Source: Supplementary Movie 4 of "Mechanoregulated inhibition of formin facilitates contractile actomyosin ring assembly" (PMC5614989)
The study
The authors rebuild part of fission yeast contractile-ring assembly from purified proteins, without cells. Actin filaments grow from formins, which stay at the growing (barbed) end, in the presence of 1 µm beads coated with the motor myosin Myo2. They test how formins behave when myosin acts on their filaments.

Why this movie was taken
It tests the mouse formin mDia2, for comparison with the fission yeast formin Cdc12. Dual-colour TIRF microscopy, single panel. Green: fluorescently labelled actin. Red: SNAP549-labelled mDia2; the formin beads are marked in yellow and labelled. A white circle marks the Myo2 bead; a yellow arrowhead marks the pointed end of the filament being followed. Other filaments are also in view. Frames are 5 s apart; the printed clock runs from 00:00 to 12:05 (min:s). No scale bar is visible in the frames supplied. The movie description says mDia2 is on beads, but the related figure legend says surface-adhered, so the exact attachment is unsure.

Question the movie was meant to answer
How do an mDia2-associated filament and the myosin bead behave when they interact, and does filament growth change or not?

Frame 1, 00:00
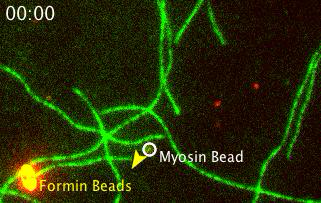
The system is a stripped-down version of the machinery that builds a contractile ring, with actin filaments, a formin and a myosin motor. mDia2 holds the barbed end of a filament and adds subunits there. If the formin is anchored, new actin is inserted at the formin and the older filament, led by its pointed end, is pushed outward. Myo2 walks toward barbed ends. A free Myo2 bead should therefore travel along the filament toward the formin, whereas a bead held in place should reel the filament past itself, pointed end first, and pull on the formin once any slack is gone. The experiment asks which behaviour occurs, and whether mDia2 keeps elongating its filament when myosin acts on it.

At this moment the two sides seem not to have engaged. Filaments already extend from the strongly mDia2-labelled formin beads, so assembly was under way before filming. The followed filament's marked pointed end lies just short of the Myo2 bead, with a visible gap, so outward growth or thermal swinging could bring them together. Another filament end also lies near the bead, and several filaments cross, so identity will need care. One frame cannot show growth rate or tension, and the filament's gentle curves suggest it is not pulled taut.

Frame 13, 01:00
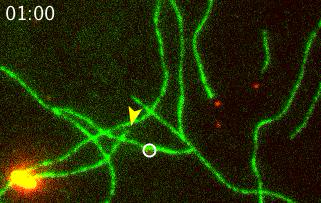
The followed mDia2 filament is still searching rather than being pulled. Over this minute its pointed end first hovers beside the Myo2 bead, then from about 00:30 swings away, so the gap widens and the end comes to lie among crossing filaments. The filament remains bent, with its other end at the formin beads. This looks like thermal bending of a flexible polymer tethered at its barbed end, with no sign of capture or tension. Its traced path seems modestly longer, as expected if mDia2 is inserting subunits at the anchored end, but the crossings make that estimate uncertain.

The neighbouring filament whose end lay near the bead has extended past it and by 01:00 lies across the bead. Overlap alone does not show that Myo2 has bound it, and no directed gliding is yet evident. The Myo2 bead has not moved, which favours a surface-held motor that would reel filaments past itself. This minute therefore probably serves as a baseline for mDia2 growth before myosin pulls.

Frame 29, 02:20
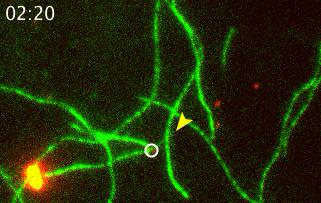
Myo2 now appears to have captured the followed mDia2 filament. Its pointed end swings back toward the bead, reaches it near 01:40, and by 02:20 projects beyond as a faint tip that advances progressively. That is the direction expected if a fixed motor walks toward the mDia2-held barbed end, although growth at the formin also pushes the tip outward.

The stretch between formin and motor straightens at capture and stays nearly straight. The mDia2 bead cluster turns and, mainly late in the interval, shifts toward Myo2, while the Myo2 bead and isolated formin spots stay put. Myosin is therefore probably pulling through the filament on loosely held formin beads. The formin-to-tip path also seems longer than at capture, suggesting that mDia2 keeps adding subunits, but a rate needs longer tracking.

Before this, the neighbouring filament's overhang shortened to the bead by about 01:40. It was probably reeled in with its barbed end trailing, so its earlier overlap likely became motor binding.

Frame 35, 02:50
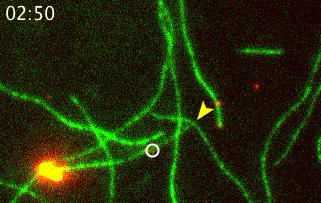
Myo2 keeps hauling the mDia2 filament past itself, and mDia2 is probably still supplying new length. The pointed end moves steadily farther beyond the stationary Myo2 bead through most of the interval, making it clear that the captured filament is gliding pointed end first.

The formin end responds in two phases. The mDia2 bead cluster moves toward Myo2 mostly in the first 10 s, then nearly stalls, later turning its long axis toward the motor. The overhang continues to lengthen during the stall, and the formin-to-motor stretch becomes gently bowed rather than tighter by 02:45–02:50. Bead movement and taken-up slack therefore cannot easily account for the later advance; insertion at the formin can, with supply briefly matching or exceeding the motor's uptake. The bow also means that tension is low or intermittent.

The neighbouring filament's end swings off the bead, returns to it, and extends clear of it by 02:50. Its hold on Myo2 is therefore intermittent, but letting go now does not argue against its having been reeled in earlier.

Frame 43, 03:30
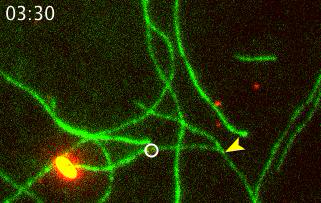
Myo2 resumes hauling after a brief pause, and this time the mDia2 bead cluster travels with its filament. Until about 03:05 the overhang beyond the motor barely lengthens. The pointed end mostly pivots toward the crossing filament, as expected for a flexible free end. From then to 03:30 the tip moves outward while the formin cluster turns and approaches Myo2. Isolated formin spots and the Myo2 bead stay fixed, so this is not stage drift. The coordinated motion supports pulling through the filament on a loosely held cluster.

Much of the new overhang can therefore be explained by bead displacement, and total filament length rises little, if at all. Growth during this interval is unresolved, partly because cluster rotation hides the exact attachment point. The formin-to-motor stretch is still bowed at 03:30, arguing against sustained high tension.

The neighbouring filament's end first extends well past the motor, then between about 03:10 and 03:25 draws back to the Myo2 bead and at 03:30 lies just beside it. Its visible length falls by about a tenth while it straightens, so the filament has slid away from the motor with this end trailing. Myo2 is probably gliding it, which would make the trailing end its barbed end.

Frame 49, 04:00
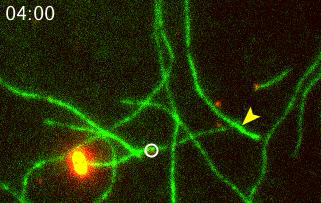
Myo2 continues to haul the mDia2 filament, and the formin probably adds some new length as it does so. The pointed end first swings toward the isolated formin spots, a pivoting of the free end, then from about 03:45 advances well beyond the fixed Myo2 bead. The mDia2 cluster turns more upright with little translation until about 03:50, then moves more clearly toward the motor.

Bead displacement accounts for more than half of the added overhang. The rest exceeds what bead movement supplied, especially before 03:50, and the formin-to-motor stretch keeps a slight bend, so insertion at the formin is the likelier source. That gain is small, and the tip lies against a crossing filament, so its exact end is uncertain.

The neighbouring filament's end is back on the Myo2 bead by 03:35, stays about 20 s, and lies just short of it at 04:00. This filament lengthened clearly when its end was free in the first minute, yet now its end gains no ground past the motor. Myo2 is therefore probably gliding it backward about as fast as it grows, or holding it by its barbed end.

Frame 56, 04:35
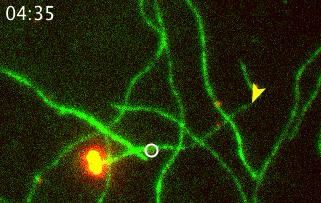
Myo2 keeps hauling while mDia2 probably keeps feeding in actin, and the balance between the two shifts partway through. After a small early step, the mDia2 cluster nearly stalls until about 04:25. The pointed end swings to and fro, as a free flexible end would, yet the overhang beyond the fixed Myo2 bead is longer by 04:25. The formin-to-motor stretch straightens modestly, but too little slack seems to be lost to supply that gain, so insertion at mDia2 is the likelier source.

From 04:25 to 04:35 the cluster moves distinctly toward Myo2 as the tip advances by a similar amount. The late gain therefore mostly reflects filament and formin being dragged together, perhaps after straightening let force reach the loosely held beads. Over the whole interval, net lengthening is small.

The neighbouring filament's end contacts the Myo2 bead from about 04:10 to 04:25, then slips just beside it. It still gains no length past the motor, so repeated gliding back by Myo2 continues to fit better than chance contact.

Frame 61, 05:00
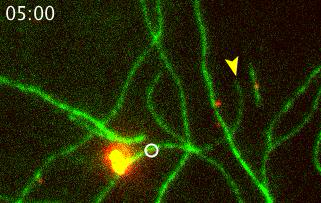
Myo2 is now dragging the mDia2 filament and its formin beads together in a more sustained pull. After mostly turning at 04:40, the mDia2 cluster keeps advancing until 05:00, closing roughly two-fifths of its distance to the motor, while the Myo2 bead and isolated formin spots stay put. The shortening stretch between them has little slack by the end, so force probably reaches the loosely held cluster more continuously than before, and no detachment of formin from filament is evident.

The overhang beyond the motor lengthens, its free end curving and swinging as it goes. Bead displacement explains most of this gain. Any surplus from mDia2 insertion is small and uncertain, because around 04:55 the pointed end overlaps a short, separate filament before the two part again.

The neighbouring filament touches the Myo2 bead around 04:45–04:50, then bends clear, ending more than a minute of repeated contact. The approaching cluster may have pushed it aside.

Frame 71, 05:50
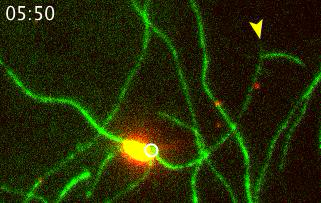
Myo2 has now drawn the mDia2 filament in until its formin beads reach the motor, and the filament starts to lengthen faster. The cluster turns its long axis toward Myo2 as it advances, overlaps the motor's position by about 05:35, then stays essentially in place to 05:50. Formin and motor seem to have met and jammed, leaving little or no visible filament between them.

The filament keeps emerging after this stall. From 05:35 to 05:50 the stretch just beyond Myo2 changes from nearly straight to a pronounced bow, while the pointed end advances past a short separate filament. Neither bead displacement nor visible slack can readily supply both, so actin is being added near the jam. Over the interval the traced path grows by about a fifth, roughly three to four times the average pace during the earlier pull. mDia2 may be inserting faster now that tension has dropped, but the change also fits a barbed end that has slipped off mDia2, hidden in the glow, and is growing on its own. This growth is therefore not clean evidence for mDia2 activity. Overlap with the short filament makes the tip uncertain until about 05:40, but the bow independently supports added length. It probably forms because filament is fed out faster than its distal part can move away, perhaps hindered at the crossings.

The neighbouring filament's end merges with the formin signal, so its Myo2 contact can no longer be judged.

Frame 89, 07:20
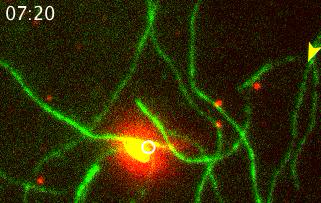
The followed filament is now released from both Myo2 and the mDia2 cluster, ending its pull. Until about 06:45 the cluster stays jammed against the motor while filament keeps emerging, its stretch beyond Myo2 repeatedly bowing and relaxing. At 06:50 the near end shows as a short stub at the bead's edge. By 06:55 this end, presumably barbed, is clearly free and then swings away from the cluster. Myo2 may have walked to the barbed end and stripped it from mDia2. Tension could also have helped: in other assays, piconewton pulling speeds mDia1 and mDia2 dissociation by orders of magnitude (PMC5969902). Breakage near the jam remains possible.

Filament length rises by more than a quarter over the interval. It was already growing several times faster in the jam than during the earlier pull, and it keeps growing after the end comes free. The barbed end may therefore have left mDia2 inside the glow, near 05:05–05:35, and only become visible once it cleared the beads. No distinct mDia2 spot marks that end, although the cluster's glow could hide one. All formin signals brighten abruptly at 07:20, an imaging change rather than more formin.

By 07:20 another filament, entering from the cluster's far side, appears to cross Myo2; capture is unproven.

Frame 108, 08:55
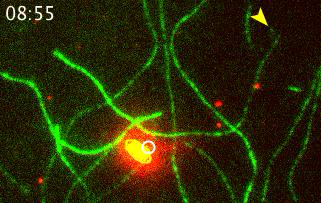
The followed filament now elongates as a free polymer, with neither Myo2 nor, apparently, mDia2 attached. Its released end swings past the bead cluster and, by about 08:10, extends well beyond the cluster's glow with no mDia2 spot on it, making a hidden formin less likely; unlabelled formin cannot be excluded. Total length rises by roughly a fifth, three to four times the average pace during the pull, while the filament bends freely without returning to Myo2.

The bright segment at the released end lengthens as the pointed-end side stays dim, fitting growth at a bare barbed end. The brightness mainly marks young actin: older filaments across the field have been fading since the start, so photobleaching alone would leave the newest stretch brightest. The border between dim and bright was already on the filament while mDia2 still held it, so it does not mark the moment of release. Formins can also incorporate labelled actin differently, but this movie cannot separate the two.

The other filament shifts off the Myo2 bead and runs along the cluster's edge by 08:10, arguing against capture. Its near-side connections rearrange at a crossing, but breakage and overlap cannot be separated.

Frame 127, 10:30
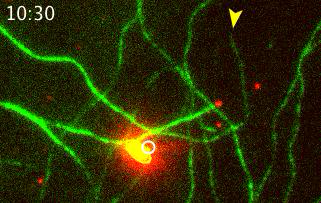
The followed filament keeps growing as a free polymer, almost certainly from its bare barbed end. It gains about a tenth in length by 09:40, a pace similar to the preceding minute and a half, with no mDia2 spot on its tip. The released end then leaves the field after about 10:00, so later growth is a minimum estimate. The dim, older portion stays about the same length while its pointed end swings, arguing against appreciable pointed-end growth or loss. The dim-to-bright transition works as a natural mark on the filament. It stays near the cluster, so Myo2 is probably not recapturing and reeling it, although a crossing there blurs the transition.

At least two neighbours also extend ends without obvious mDia2 at their tips. One grows past the cluster toward an isolated formin spot, where its overlap by 10:30 need not mean binding. The missing spots suggest that formin-free assembly is common here; the ends' brightness by itself shows only that their actin is new. The other end parts cleanly from its neighbour by about 09:10, so overlap now better explains the rearranged crossing I noted at 08:55 than breakage.

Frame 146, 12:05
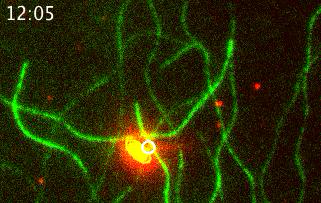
Myo2 has recaptured the released filament and is reeling it past itself, pointed end first. After little movement at 10:45, the bright, barbed-end part begins to emerge beyond the motor by 11:00–11:20. The trailing barbed end re-enters view by about 11:15, then closes steadily on the bead until only a short stub remains at 12:05. Matching length appears on the other side as a deepening loop, which leaves the field by 12:05. This opposite, sustained movement fits a fixed motor walking toward the barbed end better than random sliding. It is also several times faster than the filament's advance while mDia2 beads were attached, as expected when there is no formin cluster to drag. The loop probably forms because filament is fed out faster than its distal part can move away. The pointed end leaves view around 11:30, so growth during this pull is unmeasured.

The mDia2 cluster stays put, unlike during the earlier pull, and no mDia2 spot marks the trailing end, supporting the earlier release.

The neighbour's bright end swings off the isolated formin spot and grows past it, so that overlap was not stable binding.

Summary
MDia2 inserts actin at the barbed end it holds, while Myo2 walks toward that end. The motor bead stayed fixed, so it reeled filament past itself and hauled in the loosely held formin beads. The filament searched by thermal bending until about 01:40, when Myo2 appeared to capture its pointed end. It then glided pointed end first. From about 02:20 the mDia2 cluster followed in steps, then in a sustained pull, and jammed against Myo2 at about 05:35. Around then the filament began to lengthen several times faster, buckling into a bow. By 06:55 the near, presumably barbed, end was free of both motor and formin, and it kept growing without a visible mDia2 spot. From about 11:00 Myo2 apparently recaptured this filament and reeled it, faster than before, until a stub remained at 12:05, while the cluster stayed put. A neighbouring filament was also drawn back to Myo2 more than once, its trailing end stopping at the bead.

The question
The mDia2 filament is captured, pulled and eventually released, and it most likely keeps elongating while Myo2 acts on it. Its traced path grows by about a fifth during search and by roughly a third between capture and 05:05, averaging about 70% of the search rate. That difference is not secure, because the formin beads turn and hide the attachment point. The cleanest moment is 02:30–02:50, when the overhang lengthens while the cluster stalls and the filament bows. Growth after about 05:05 should not be counted as mDia2 activity: it approaches the pace of the later free filament, so the end may already have left mDia2. The answer is partial. Growth does not stop, but a modest slowing cannot be excluded; the baseline is short, tension is unmeasured and crossings blur the path. Contrast with Cdc12 needs its own movie.

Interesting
First, Myo2 may strip mDia2 from its filament on reaching the barbed end. Release is clear, but the mechanism is uncertain because breakage or dissociation could also explain it. In other assays, piconewton tension speeds mDia2 dissociation by orders of magnitude (PMC5969902). Tracking single labelled mDia2 molecules, with and without Myo2 or with motors too weak to pull, would separate these.

Second, the change of pace may record when formin let go. Growth quickens three- to fourfold as the beads meet the motor, well before the free end is seen at 06:55, and a neighbour's free end grew at the fast pace from the start. I am fairly confident in the pattern, less in its cause. Actin brightness is a poorer marker: older filaments lose about half their signal during the movie, and the dim-to-bright border was present before release. Adding capping protein, which should block bare ends, or imaging at lower exposure would test both readings.

Third, two bead types reproduced search, capture, pulling and release, resembling the model proposed for node condensation in fission yeast. Bead convergence is clear, but relevance to cells is a guess. Repeating this with several mobile formin and Myo2 beads, and tuning release with cofilin, would show whether release prevents clumping.

